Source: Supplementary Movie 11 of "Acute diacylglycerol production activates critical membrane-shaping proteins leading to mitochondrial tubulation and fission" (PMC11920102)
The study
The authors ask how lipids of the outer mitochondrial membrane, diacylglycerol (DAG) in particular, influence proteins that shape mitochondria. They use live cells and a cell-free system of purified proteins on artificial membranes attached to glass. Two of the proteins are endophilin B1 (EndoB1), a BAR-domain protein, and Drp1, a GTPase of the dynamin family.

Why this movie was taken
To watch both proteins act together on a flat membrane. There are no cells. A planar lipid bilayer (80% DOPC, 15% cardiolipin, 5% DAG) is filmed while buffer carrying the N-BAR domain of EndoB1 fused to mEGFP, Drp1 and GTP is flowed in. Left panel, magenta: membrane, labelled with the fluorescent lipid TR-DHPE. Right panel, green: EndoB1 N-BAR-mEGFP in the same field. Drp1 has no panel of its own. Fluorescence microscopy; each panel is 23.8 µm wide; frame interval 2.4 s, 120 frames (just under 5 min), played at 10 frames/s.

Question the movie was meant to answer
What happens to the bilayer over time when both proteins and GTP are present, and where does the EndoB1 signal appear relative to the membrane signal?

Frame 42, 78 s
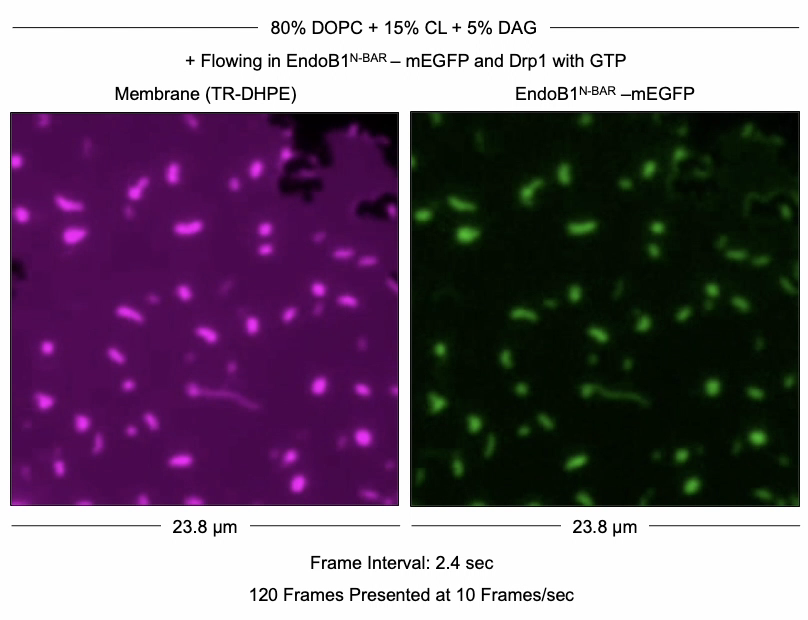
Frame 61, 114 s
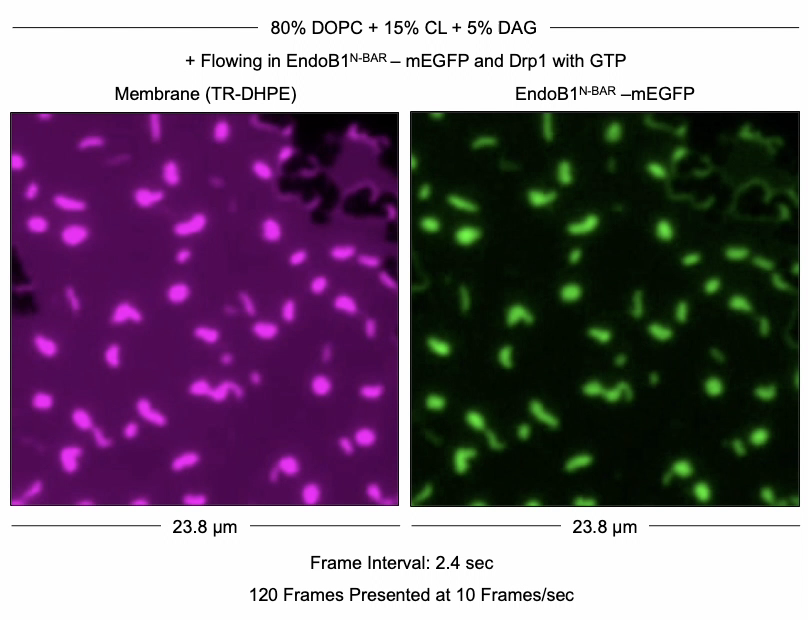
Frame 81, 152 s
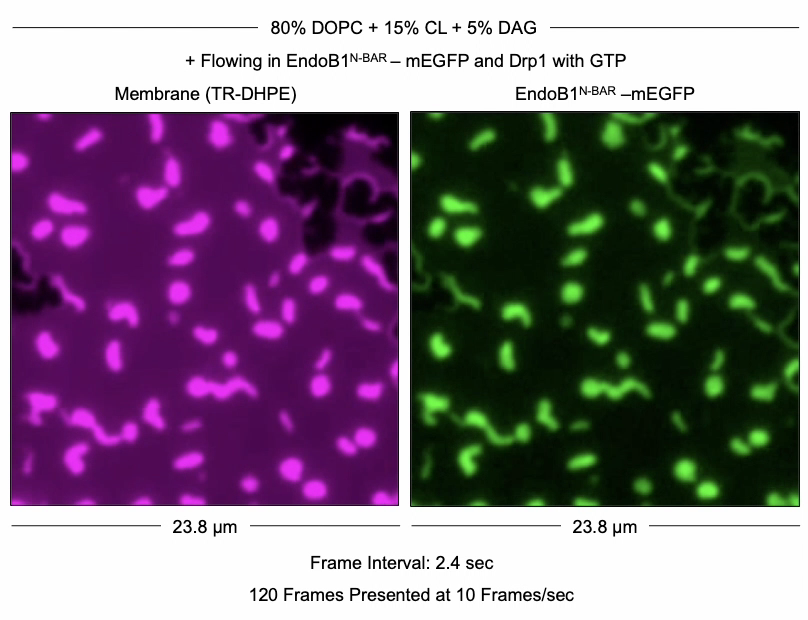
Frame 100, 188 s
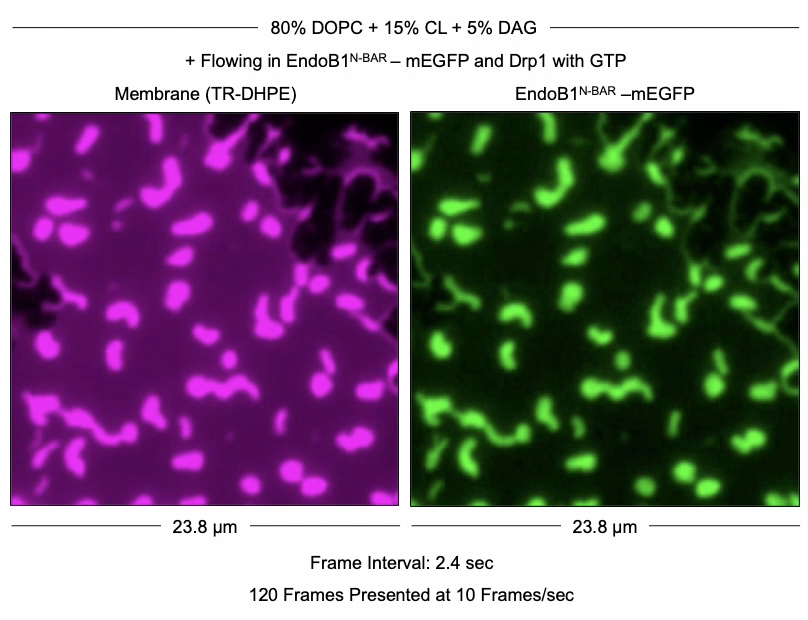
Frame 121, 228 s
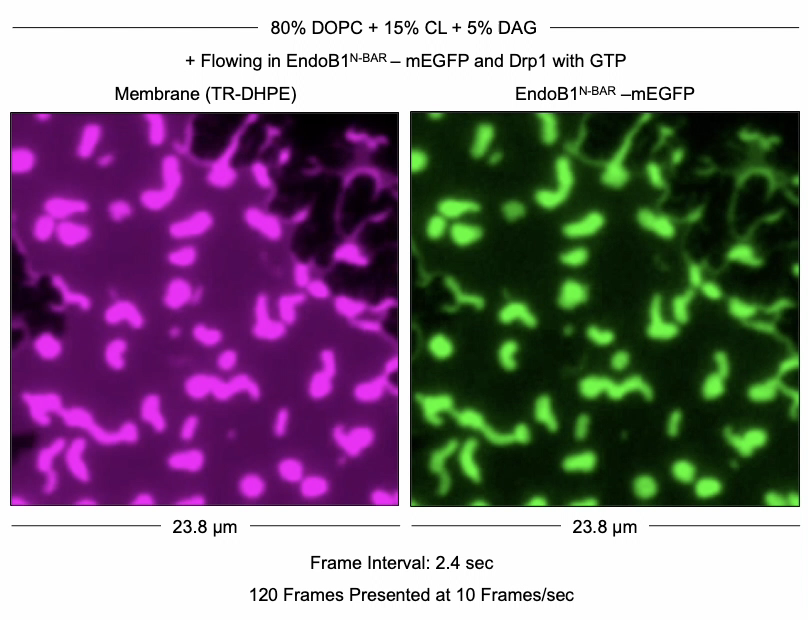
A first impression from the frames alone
Joining far outnumbers cutting although Drp1 and GTP are present. Separate bodies fall from about 60 to about 40 after about 137 s and the joints persist. Only one plausible break is seen, at a receding edge. Drp1 with GTP is established as a constricting machine and cuts ready-made tubes of this lipid mixture within about 20 s in a companion movie. Inference: the EndoB1 coat, low tension, tube width, or Drp1 dose blocks fission, or Drp1 even helps tether neighbouring bodies. The cause is not shown because Drp1 is unlabelled.

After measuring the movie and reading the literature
A membrane-bending protein coat blocks Drp1 from cutting
When the membrane-bending part of endophilin B1 and the membrane-cutting enzyme Drp1 act together on an artificial membrane, the small tubule clumps grow and merge with almost no visible cutting, as the authors themselves report and test.

Endophilin B1 bends membranes into thin tubules, and Drp1 can cut such tubules when it hydrolyses GTP. The pair might be expected to sprout tubules and sever them. The first reader saw the opposite: bodies join and hardly ever break.

What is missing comes first. Drp1 is never imaged with EndoB1, no EndoB1-only movie matches the 0.1 µM dose, and no GTP analogue was used with both proteins. The cause is therefore inferred.

The pixels support the observation in this one field. Membrane bodies rise from 44 to 64 by 133 s and end at 40; higher thresholds give smaller falls, such as 54 to 44. Joins outnumber splits three to seven fold, and they last: 28 of 31 scorable joins at the second threshold, against 1 of 5 splits. Of 19 split detections, 12 re-join; of the seven others I see one clear break, in a rod at the receding sheet edge. The lower-left chain forms and stays. Against this, only one new image appears per 5.7 s, the brightness-peak count rises, bodies grow to 21% of the field so that blur joins some, and at the lowest threshold 6 of 17 splits last. 'Joining' here means contact or bundling, not demonstrated fusion.

The same linking finds cutting where it is plain: 182 splits to 74 joins for Drp1 on DAG tubes in Movie 5, though it is noisy on the PI tubes. In Movie 9, EndoB1 alone, joins again dominate and last, 29 of 32. Joining therefore does not need Drp1.

The paper says this about this very movie: fission was not readily apparent and tubules kept growing and coiling much as without Drp1. It describes coalescence in Fig. 7f. It tests hidden cutting by photobleaching; in Movie 12, 20 of 24 bleached bodies end brighter than the flat membrane, though this cannot exclude cuts inside a bundle. In Supplementary Fig. 11f straight tubes that Drp1 fragments stay whole once EndoB1 is added, and their width is similar to that of EndoB1 tubules. That argues against width or weak Drp1, and favours the coat keeping Drp1 from the surface. A related block of dynamin by endophilin was already known.

The observation is confirmed in one field and the leading explanation is the paper's own. Only a count is added, so interest is low.

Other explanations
1. Cutting occurs but is hidden by coiling/tethering or the 5.7 s sampling: 0.15. For: resolution, bundling, re-joining. Against: recovery of most bleached bodies and intact straight tubes.
2. Joins are only blur fusion of brightening bodies: a part contributor about 0.3, full account <0.1. For: area growth, peak count not falling. Against: chain formation seen directly. It does not explain the lack of cutting.
3. Drp1 too dilute or inactive: about 0.05. 1 µM Drp1 + 1 mM GTP against 0.1 µM EndoB1. Caveat: in the fission-kinetics method Drp1 was preloaded with GppNHp before GTP, so Movie 5 may not match the co-flow protocol; the Fig. 11f upper row, labelled as flowing Drp1 with GTP, is the nearer control. Activity in the filmed mixture is untested.
4. Low tension or wrong width as main cause: about 0.1. The paper gives 15.5 nm radius for uncoiled EndoB1 tubules and 16.2 nm for DAG tubes that Drp1 cuts (Fig. 5c); straight extruded tubes are protected too. Tension was not measured.
5. Drp1 tethers neighbours: about 0.05. Not needed, since Movie 9 joins without it; an added contribution is untestable at unmatched dose.
(Rivals overlap; the numbers do not sum to 1.)

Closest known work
PMC11920102 (source, opened): same movie, same conclusion, same proposed causes; lacks only the join/split count.
PMC5663480 (eLife 2017, opened in passages), nearest other paper: excess endophilin co-assembling with dynamin on tubes blocks fission in vitro by intercalating between dynamin turns. Same: an endophilin coat stops a dynamin-family cutter. Differs: dynamin binds endophilin through SH3-PRD and full block needs a 4x endophilin excess; here the N-BAR alone, at a tenth of the Drp1 concentration. The source paper already makes this comparison to endophilin/dynamin.
PMC3465558 (abstract only): BAR scaffolds limit fission by hydrophobic insertions. PMC11799418 (abstract only): EndoB1 structure and scaffolding.
Left as new: only a count.

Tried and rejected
Drp1-assisted tethering: Movie 9 joins without Drp1. Rate or shape comparison of Movie 11 with 9: EndoB1 dose differs ten-fold. Shape of Movie 12 against 10 (aspect ratio about 1.4 against 1.4-1.6; area 1.5-1.7 against 0.4-0.6 µm2): display and incubation unmatched, not used. Peak counting as a body count: inflated in large bodies. Two script parts stopped for memory and were rerun in a check.

